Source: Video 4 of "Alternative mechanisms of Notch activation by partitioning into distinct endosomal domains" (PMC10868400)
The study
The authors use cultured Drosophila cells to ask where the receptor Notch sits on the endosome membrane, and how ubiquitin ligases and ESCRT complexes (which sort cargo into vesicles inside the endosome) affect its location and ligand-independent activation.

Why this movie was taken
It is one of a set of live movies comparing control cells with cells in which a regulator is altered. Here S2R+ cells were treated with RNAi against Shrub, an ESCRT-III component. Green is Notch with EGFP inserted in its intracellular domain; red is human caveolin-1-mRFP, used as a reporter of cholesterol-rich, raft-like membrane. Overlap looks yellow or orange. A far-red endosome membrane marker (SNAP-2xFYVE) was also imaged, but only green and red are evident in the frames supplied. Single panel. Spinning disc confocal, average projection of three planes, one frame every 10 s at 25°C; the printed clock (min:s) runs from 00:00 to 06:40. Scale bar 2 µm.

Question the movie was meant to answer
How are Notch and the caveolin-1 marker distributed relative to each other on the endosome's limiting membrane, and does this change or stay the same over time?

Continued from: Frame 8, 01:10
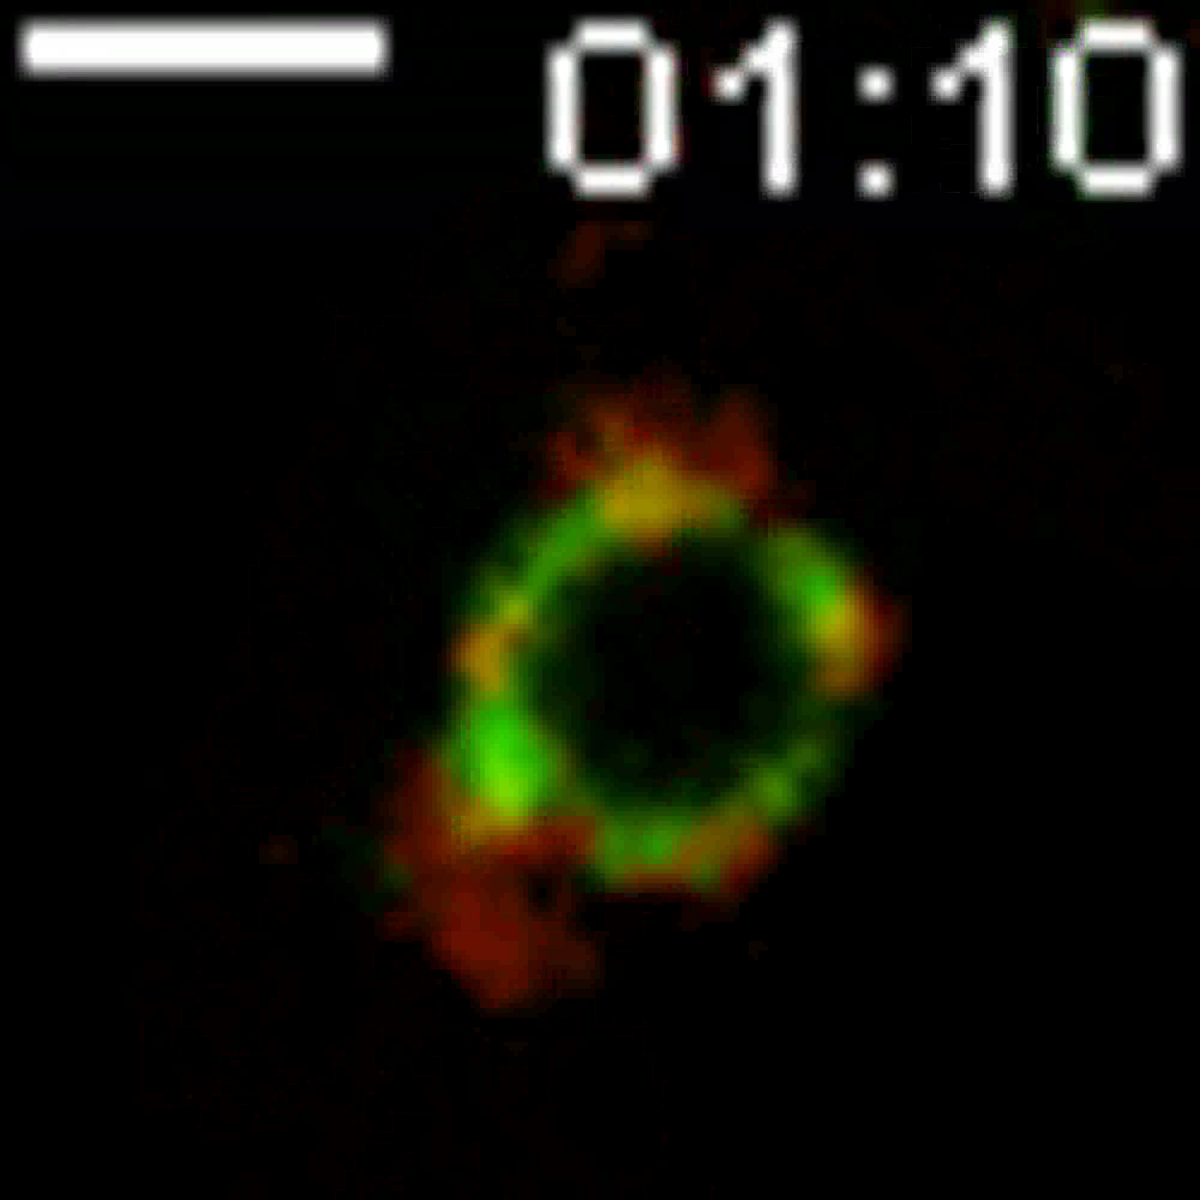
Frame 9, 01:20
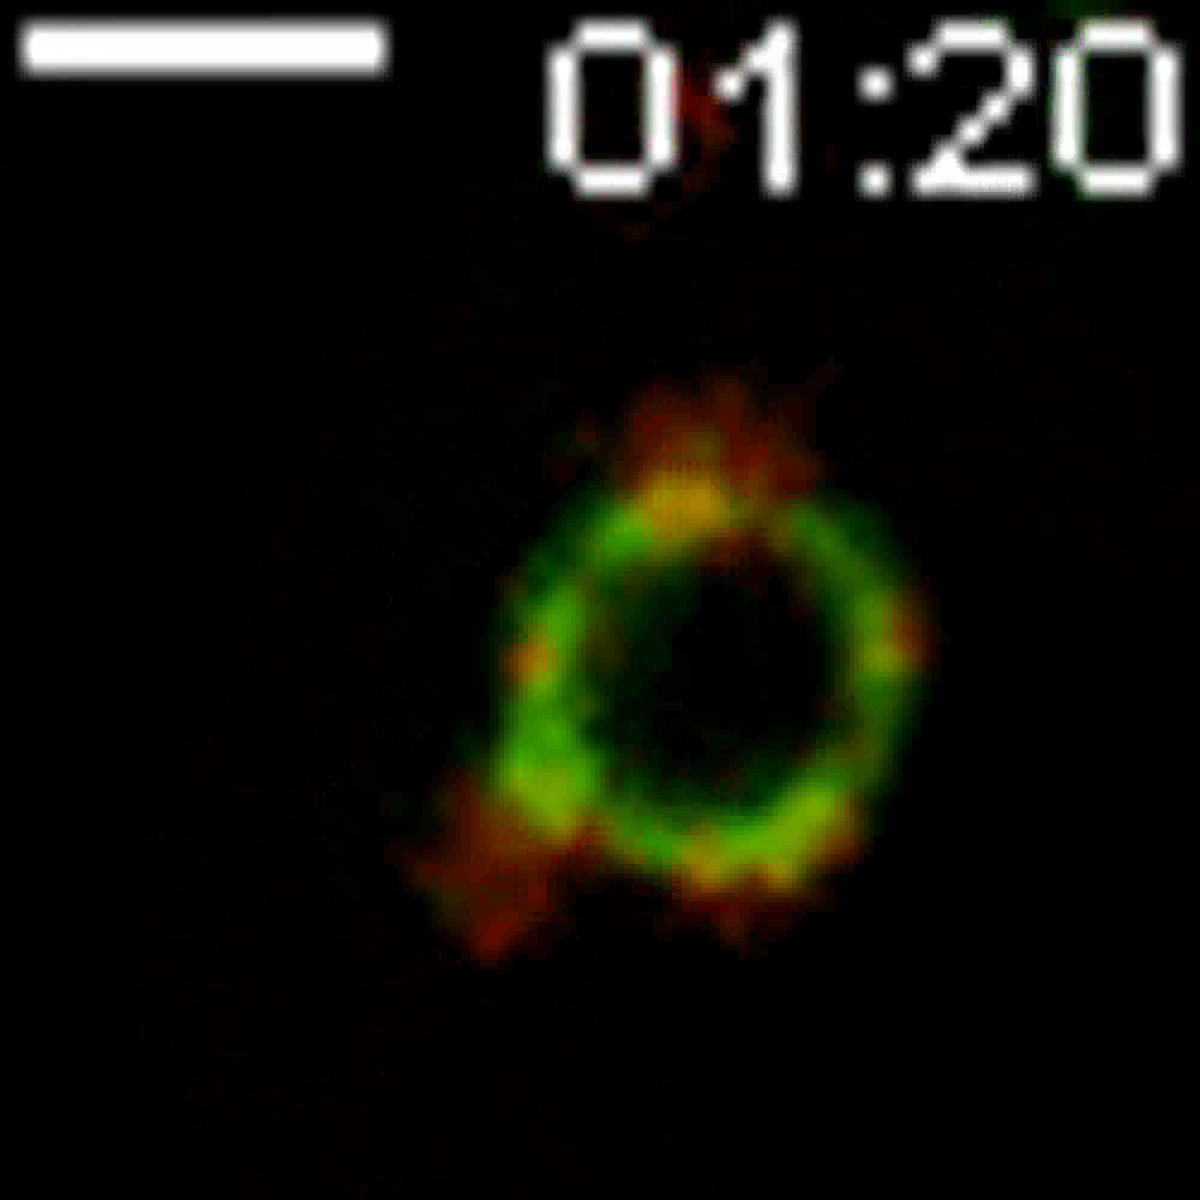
Notch re-forms a nearly continuous ring, so the fragmentation seen 10 s earlier was transient. The short patch on the side away from the dense cluster spreads into a longer, more even arc, leaving caveolin-1 there mainly as an outer spot. In the formerly broken stretch beyond the cluster's narrow gap, Notch and caveolin-1 both strengthen and overlap. The cluster dims and broadens, with more caveolin-1 overlap at its edge. Segregation is therefore partial and changeable; lateral exchange between domains is plausible, though tilt or focus could contribute.

The endosome moves about 0.3 µm, while the mixed patch under the caveolin-1-rich cap, the small mixed patch and the cluster keep nearly the same angular positions. This argues again against in-plane rotation and suggests that domain positions outlast their changing composition. The cap travels along, and the other caveolin-1-rich neighbour stays in contact as its outer part shrinks, consistent with tethering but not proof of fusion. The lumen remains weakly labelled.

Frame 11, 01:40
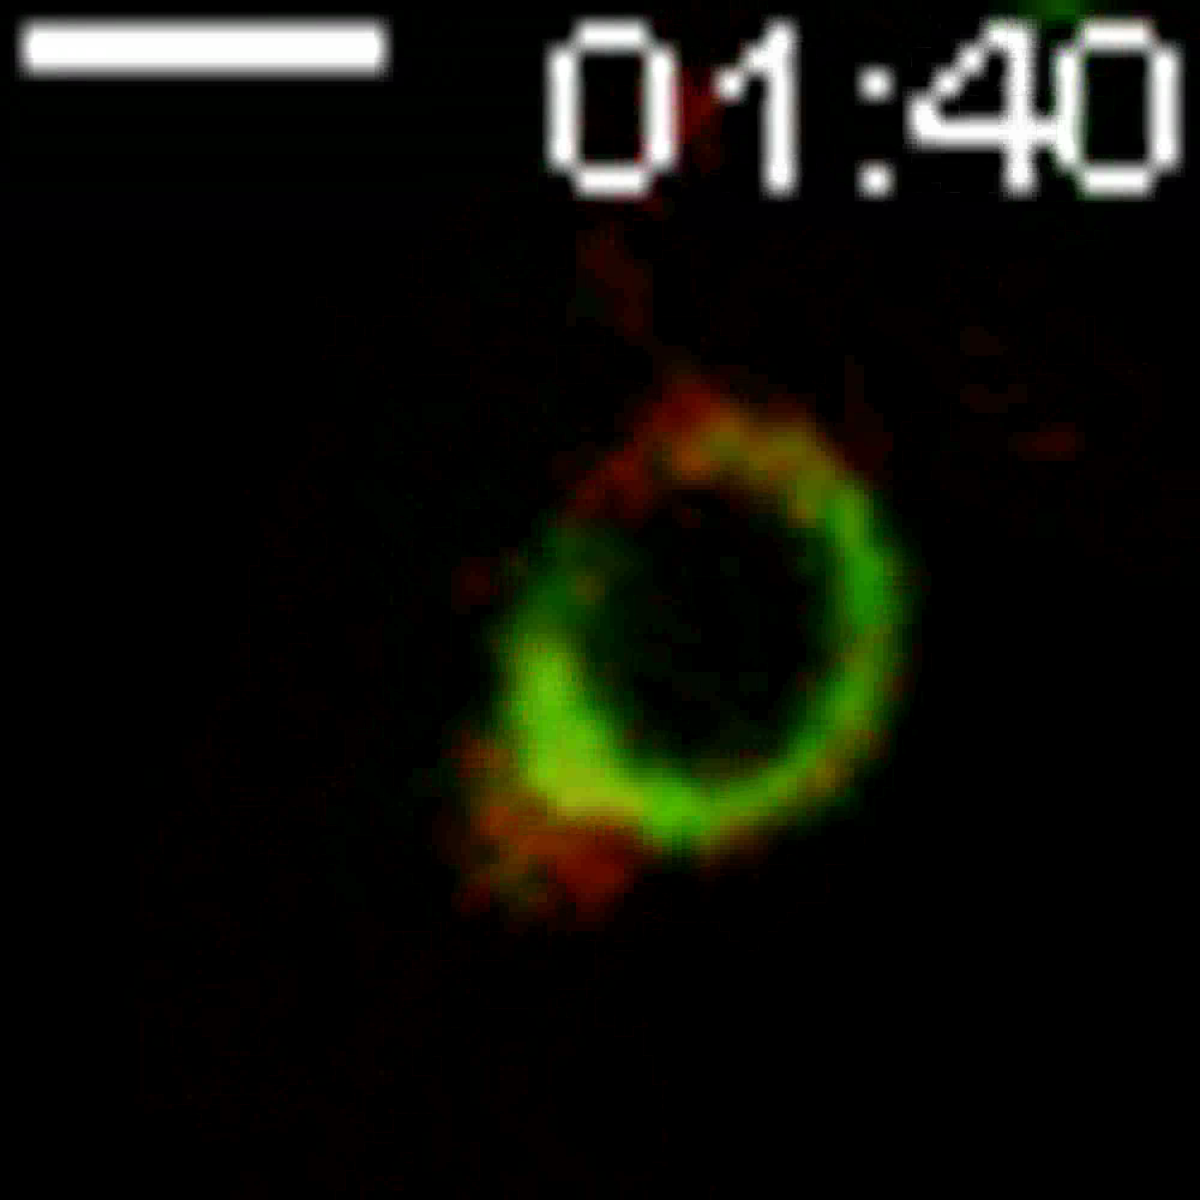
Notch has re-polarised: the dense cluster brightens and lengthens into a thick crescent, now continuous with the neighbouring arc across the former narrow break. Over the first 10 s, the cluster and the small mixed patch beside it become one mottled zone, which is smoother and brighter 10 s later, as if clusters were coalescing. Meanwhile Notch fades from the membrane between crescent and cap, leaving caveolin-1 dominant near the cap. Depletion next to enrichment suggests lateral movement into the crescent, though tilt could contribute as the endosome becomes more oval.

Segregation remains partial: caveolin-1 overlaps part of the crescent, and the strong mixed patch under the cap gives way to a weaker, broader overlap further round the rim. My earlier suggestion that domain positions outlast their composition was therefore too strong.

The cap's outward bulge flattens against the rim, and a faint caveolin-1-positive strand now approaches it, possibly a tubule or passing carriers; fusion is unproven. The lumen remains weakly labelled.

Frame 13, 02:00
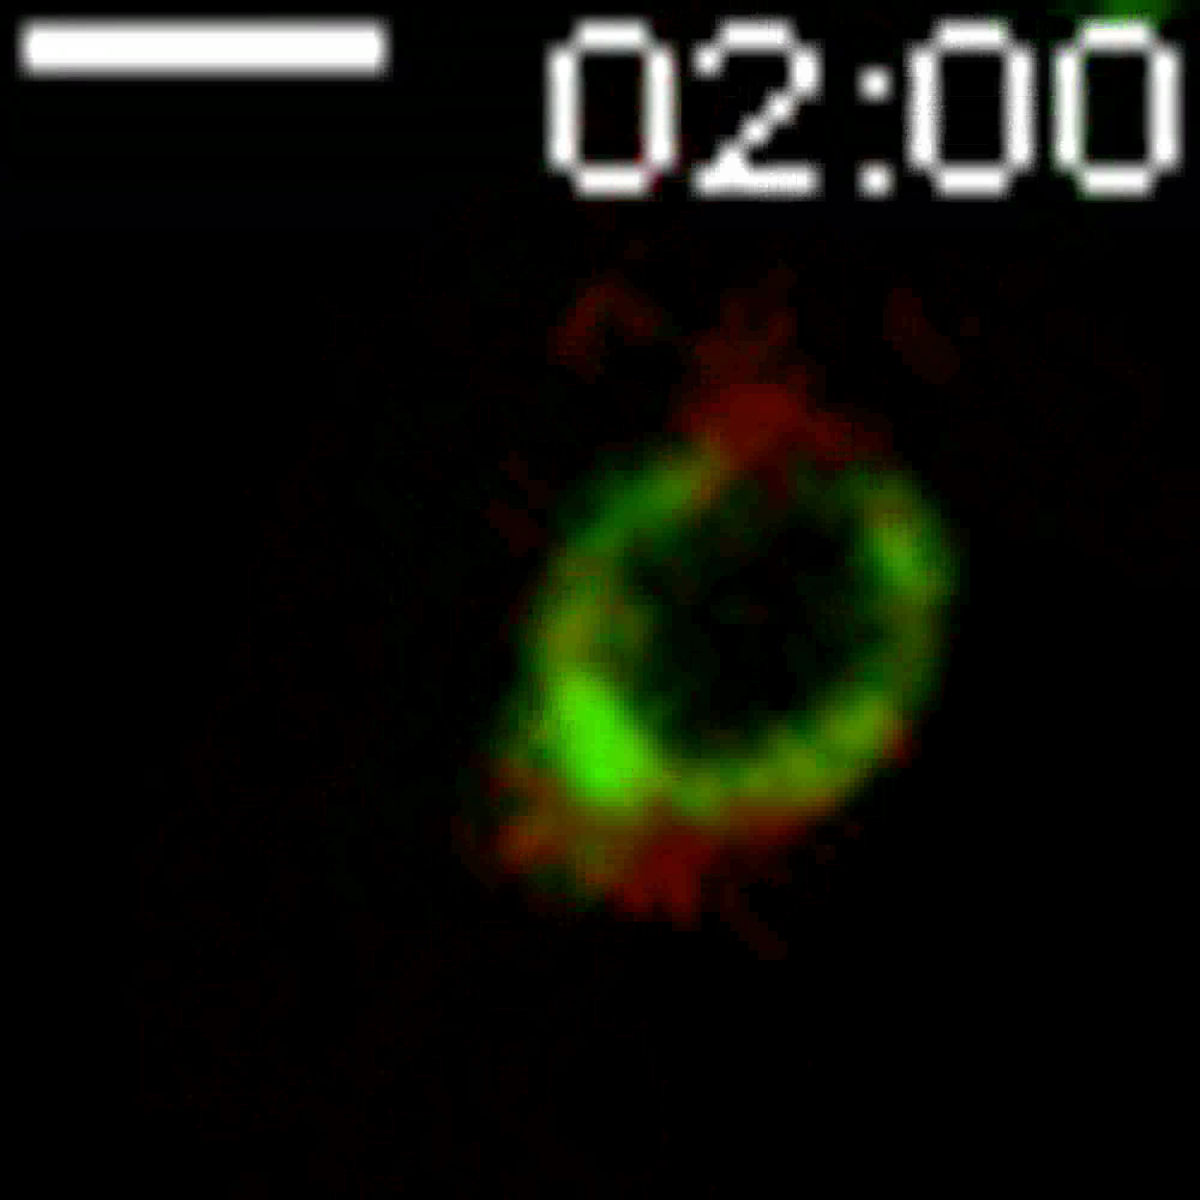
Notch and caveolin-1 separate locally at the cap. Over the first 10 s they overlap there in a stronger, caveolin-1-dominated patch; 10 s later caveolin-1 sits outside the rim as a tapered projection, leaving a Notch-poor gap beneath it. Notch rises on the flank toward the cluster, the stretch depleted earlier, so it may have moved sideways out of the mixed patch, though tilt could also open the gap.

Faint caveolin-1-positive strands around the cap extend and then fragment. Tubules pulled from the endosome, or carriers meeting it, could explain the projection, but neither fission nor fusion is resolved.

The thick crescent contracts within 10 s into a compact, bright Notch cluster, then holds, while overlap strengthens in the arc beyond it. Notch far outweighs caveolin-1 in the cluster, but caveolin-1 is not excluded: it is as strong along the cluster's side of the rim as elsewhere, and the two remain positively correlated around the rim (about 0.5). This is therefore concentration of Notch more than sorting away from the marker. The cluster has repeatedly re-formed beside the caveolin-1-rich neighbour, so that site may favour Notch clustering, and the crescent was not lasting coalescence. The lumen remains weakly labelled.

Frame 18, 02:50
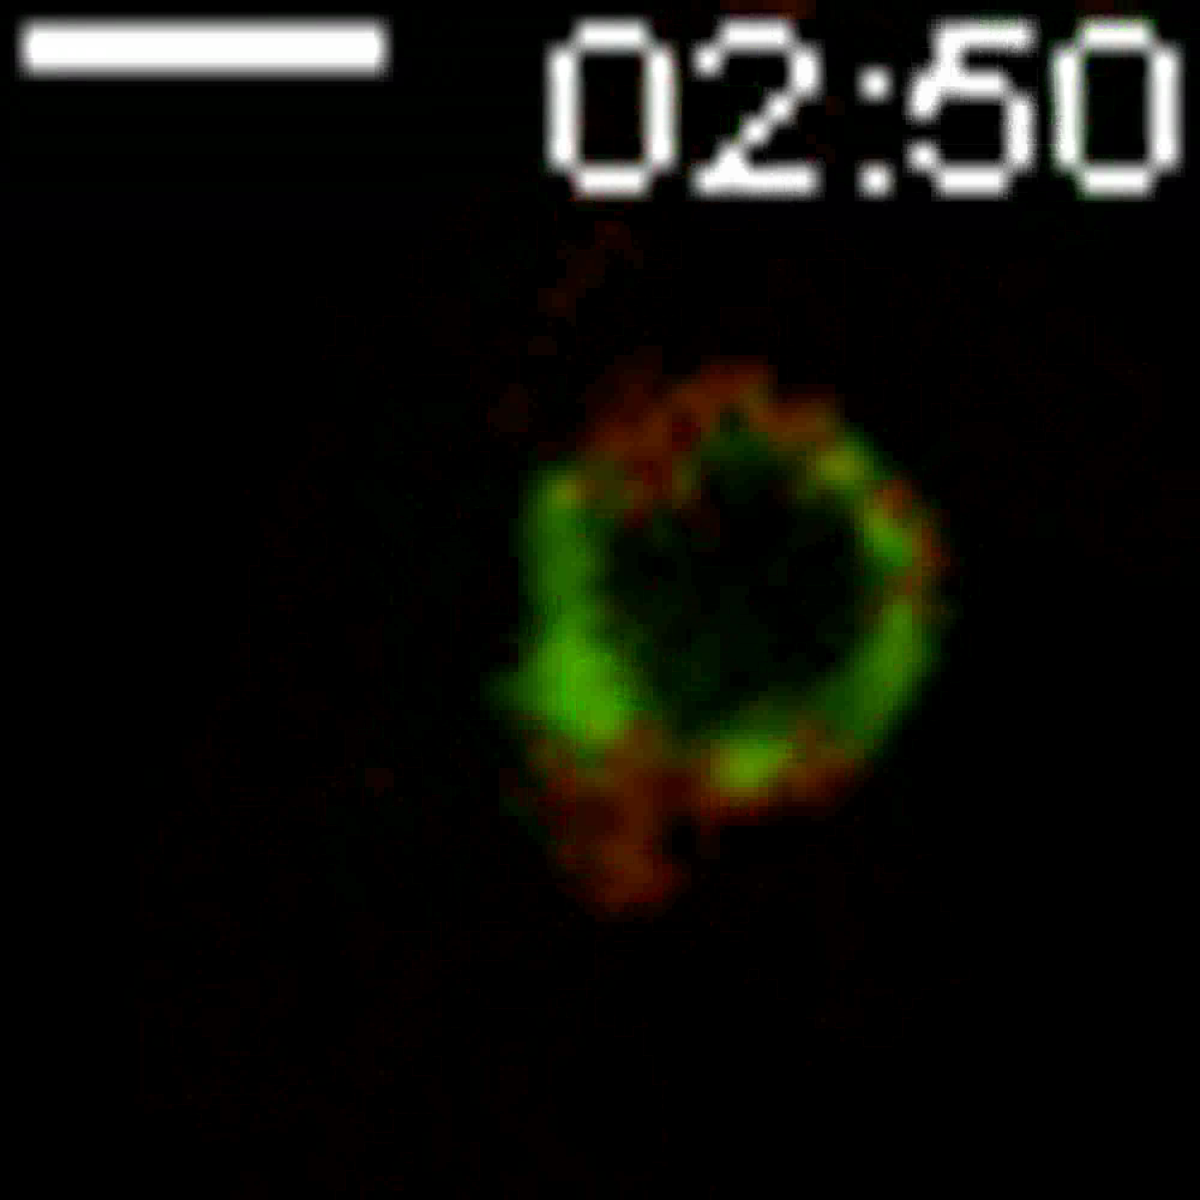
Notch's dense cluster first tightens, then loosens. It is most concentrated at 02:20, about three times the typical rim level, lengthens into a crescent at 02:30, then dims and spreads along its side of the limiting membrane by 02:50. It keeps its base beside the caveolin-1-rich neighbour throughout, which supports that site favouring clustering, perhaps through a membrane contact or a coat. Toward the opposite arc, Notch thins into a short bright patch with caveolin-1 in the gap, so lateral exchange is plausible, though focus could account for some dimming.

Sorting sharpens over the last 20 s: Notch and caveolin-1, positively correlated around the rim until 02:30, become uncorrelated by 02:50 as caveolin-1 takes over the Notch-poor membrane at the cap. There the projection collapses onto the rim within 10 s, gathers toward the crescent's upper end, and finally forms a broad, thin arc. My view of the cap as probably a separate compartment now looks weaker: it may be a protruding domain or tubule relaxing into the endosome, or a carrier merging with it.

Caveolin-1-positive, Notch-poor structures appear nearby and vanish within 20–30 s, consistent with passing carriers; none is seen budding from the endosome. The lumen remains weakly labelled.

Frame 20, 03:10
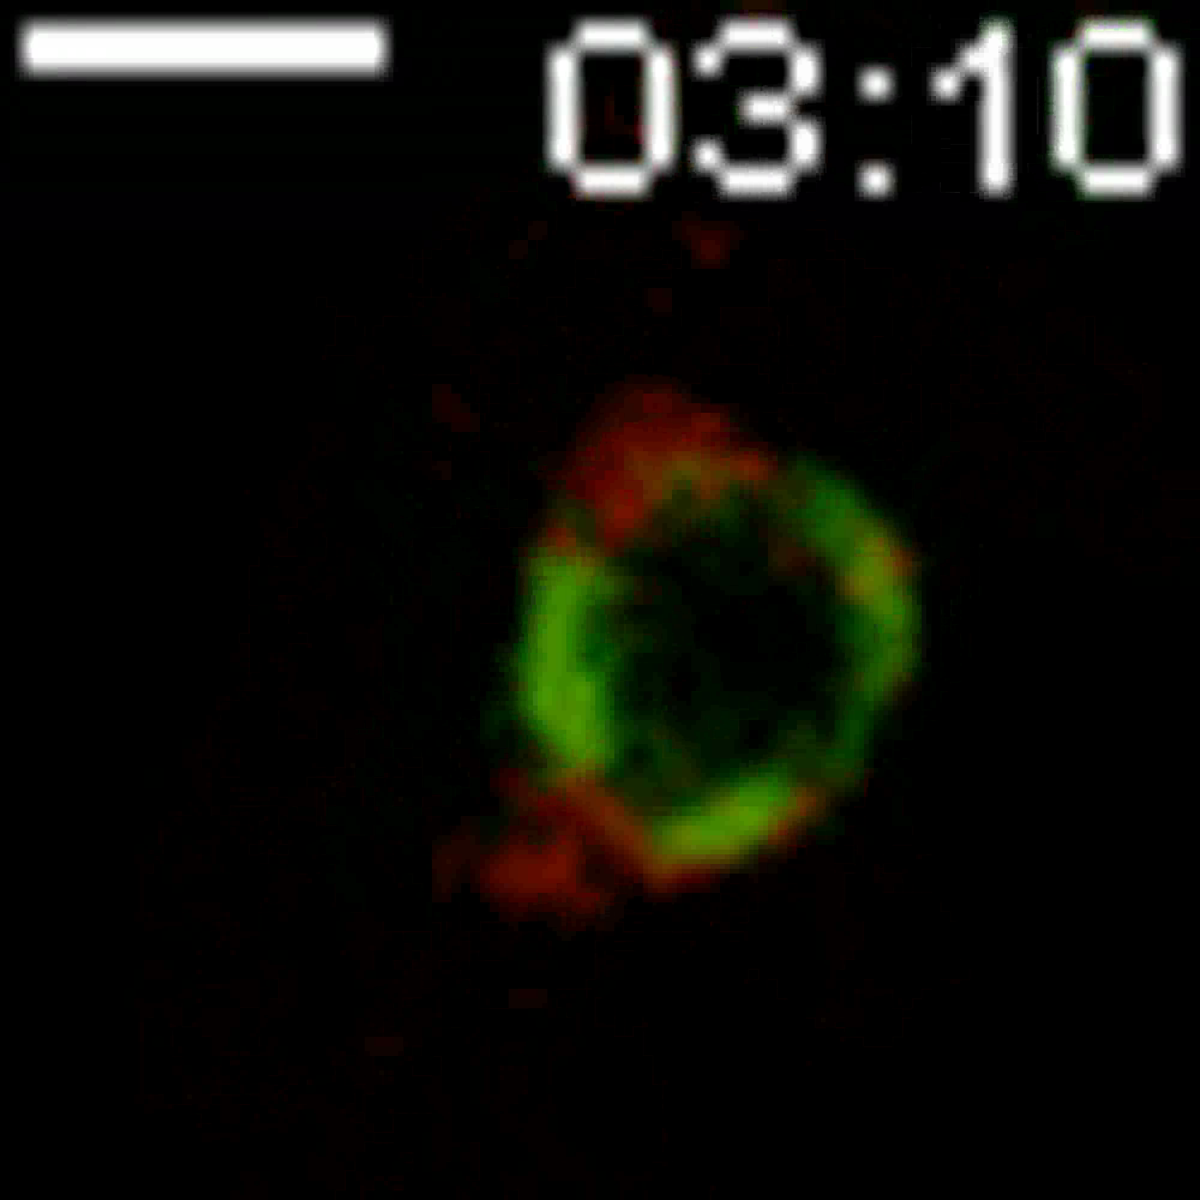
Notch and caveolin-1 sort sharply into alternating domains at 03:00, then relax a little by 03:10. At 03:00 they are clearly anticorrelated around the rim for the first time (about −0.4); 10 s later faint caveolin-1 again underlies the Notch crescent and the correlation is slightly positive. The dense Notch cluster evens out into a crescent bordered by caveolin-1-rich membrane at both ends. Across the contact with the caveolin-1-rich neighbour, the short Notch patch lengthens over 20 s into a bright band almost 1 µm long, with caveolin-1 mainly along its outer edge. Notch is now dense on both flanks of that contact, so it may act as a boundary rather than a single clustering site; lateral flow or coalescence could build the new band, though tilt may contribute.

Within the first 10 s, the thin caveolin-1 arc gathers into a thick wedge beside the crescent, then becomes a dome protruding outside the rim. This weakens my suggestion of lasting relaxation or merger: the cap may be a repeatedly deforming domain or a docked compartment.

The endosome moves about 0.3 µm, and the neighbour stays in contact, favouring a mobile tether. The lumen remains weakly labelled.

